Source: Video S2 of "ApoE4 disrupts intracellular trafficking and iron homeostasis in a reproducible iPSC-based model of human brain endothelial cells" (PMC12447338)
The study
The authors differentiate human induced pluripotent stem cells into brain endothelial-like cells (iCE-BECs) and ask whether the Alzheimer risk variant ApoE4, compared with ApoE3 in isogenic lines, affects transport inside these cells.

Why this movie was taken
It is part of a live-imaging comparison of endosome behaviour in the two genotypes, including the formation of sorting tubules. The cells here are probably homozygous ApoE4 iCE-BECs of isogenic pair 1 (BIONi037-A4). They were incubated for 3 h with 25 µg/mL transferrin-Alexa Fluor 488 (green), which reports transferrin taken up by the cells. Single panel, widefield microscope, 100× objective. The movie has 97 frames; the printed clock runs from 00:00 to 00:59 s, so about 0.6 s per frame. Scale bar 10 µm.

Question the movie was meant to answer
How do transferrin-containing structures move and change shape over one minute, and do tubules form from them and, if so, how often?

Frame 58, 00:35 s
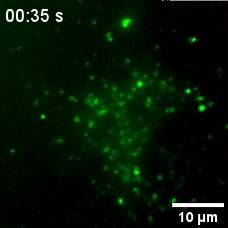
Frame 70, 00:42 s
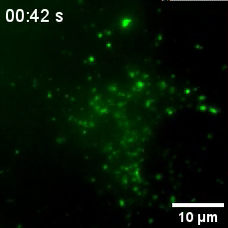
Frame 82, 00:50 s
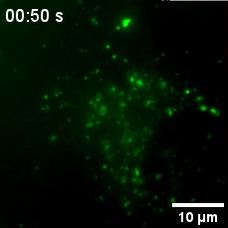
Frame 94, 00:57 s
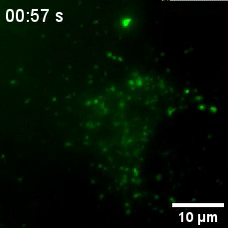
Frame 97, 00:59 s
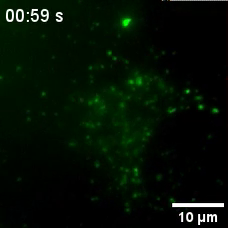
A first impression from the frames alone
Faint, continuous curved line of transferrin signal, several micrometres long, that keeps its place for over 10 s. Frames: as the bright endosomes fade, a dim, thin, gently curved line becomes visible in the close-ups (clearest in frames 83, 91 and 94), roughly 5-7 µm long. It keeps nearly the same course and ends near a slightly brighter endosome. A fainter trace may already be there around frame 64. The notes record only short-lived strands and do not mention it. Known: recycling endosomes can form long tubular networks, and receptor-bound transferrin labels them. Inference: this could be a stable recycling tubule hidden earlier by glare, so the movie may hold a static tubule population that an event count would miss. It could also be a membrane fold, a nuclear rim, or unresolved vesicles along one microtubule.

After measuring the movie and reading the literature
Lasting transferrin line appears where a vesicle arrived
In one ApoE4 brain endothelial-like cell, one faint transferrin line that lasts about 12 seconds is real, but it was not hidden by glare: it appeared in the second half of the movie at a spot a bright vesicle had just moved into, though whether the vesicle caused it is untested.

The first reader saw a faint curved line late in the movie and suggested a stable recycling tubule previously hidden by glare. The line is real. Its supposed origin is not. All that follows rests on one line in one cell, with no marker for membrane, microtubules or recycling endosomes, so its identity is inferred.

In frames 77-97 a thin line runs between two endosome-poor pockets. Its course stays within about 1.5 pixels for 12 seconds and its brightness pattern keeps its form. It is about as narrow as a single dot. The whole course is about 8 micrometres, but the upper part is mostly fixed dots; the continuous part is about 3.5. When the best path was sought in every box of the cell, only 2 of 388 matched it, and both were this line; none of 1,164 did in earlier windows, and none of 2,104 in the ApoE3 movie. The thresholds came from the target, so this shows that it stands out, not that genotypes differ.

It was not waiting beneath the glare. Its site exceeded its flanks by 3-5 grey levels until frame 50 and by 14 at the end, although the cell had lost more than half its signal. A synthetic line added to the early frames was visible and read six times what is there. The site brightened after frame 55; the line sharpened in a second stage near frame 77.

Just before, a bright vesicle moved into the site and faded; a mesh and an oblique strand followed, then the line. Transfer of transferrin is tempting but untested, and three results speak against leaning on it. The vesicle's light falls short of the gain. Gains that large occur in 8% of boxes. Other arrivals leave lasting gains no more often than chance, 2.9% against 2.7%. Halted, closely spaced vesicles remain the chief rival, and a slight late loss of sharpness keeps a focus change possible.

Figure 5G uses this movie, confirming ApoE4, but ends at 30 seconds and marks other structures. The paper counts tubules by eye and I found no lifetimes. Transferrin-containing recycling tubules averaging 3.0 micrometres are known, long stable ones are named, and vesicles pass cargo to tubular endosomes. This is an ordinary structure in a new setting. Raw planes with a recycling marker, and tubule lifetimes in both genotypes, would decide whether fewer tubules form or fewer divide.

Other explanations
Unresolved, closely spaced vesicles halted along one microtubule: about 0.2. For: fixed beads in the upper part and at both ends, beading at 93-96. Against: smooth core (CV 7-9%), no movement along it for about 9 s. Optics cannot exclude it.
Structure entering focus or one of the two projected z planes: about 0.12. For: supplement describes two planes 1 um apart, maximum-projected for scoring; overall sharpness falls from about 0.173 to 0.155 after frame 86. Against: width of fixed puncta steady and drift within about 0.5 px from frame 41; onset local.
Membrane fold, cell border or nuclear rim: about 0.05. Against: forms within seconds, changes course before frame 77, ends at endosomes. No label excludes it.
Compression or block edge: about 0.03. No 8- or 16-px edge peak beyond an odd/even rescaling pattern; the line curves off the grid.
Existing line hidden by glare (first reader): rejected by the raw rise and injection, save for an unfilled tubule holding no transferrin, which cannot be seen.

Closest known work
Nearest: PMC6280653 (opened in passages). KIF13A recycling-endosome tubules in HeLa contain internalised transferrin and average 3.03 um in controls; Rab22A tubules are shown live at 0, 16 and 40 s. Same: cargo, length, tubules in living cells. Differs: overexpressed markers, HeLa. Left as new: only one example in an ApoE4 iPSC-derived brain endothelial-like cell, with its onset on film.
PMC7948492 (opened): refers to long, stable Rab10 recycling tubules. Same: stability. Differs: no transferrin in brain endothelium.
PMC9359993 (opened): Rab5 and Rab11 vesicles kiss-and-run with tubular SNX1 compartments and pass cargo, with mammalian data. Same: vesicle meets tubule. Differs: markers; transfer unproved here.
PMC5412567 (opened): tubules over 2 um counted in fission-defective (spastin/IST1) cells. Differs: fixed cells, knockdown.
PMC5179261 (opened): automated counting that excludes the perinuclear centre, so misses tubules there. Same concern about counts.
PMC7695481 (opened): tubules in brain endothelium, but LRP1 and polymersome cargo.
Villasenor 2017, cited by the source, was not retrieved.

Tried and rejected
Unmasking by bleaching: rejected. Block edge, drift: no fit. Vesicle as sole source of the signal: balance does not close. General arrival-leads-to-gain rule: not found once this event is removed. A first arrival test (0 of 1,789 both) missed the target itself, so it does not count. Ridge detector missed the target, so its counts are not used. Blind step search finds this site at steps 50 and 60, but 1-4 elongated gains arise at each step in this cell, and more in mmc3: elongated gain alone is not rare.

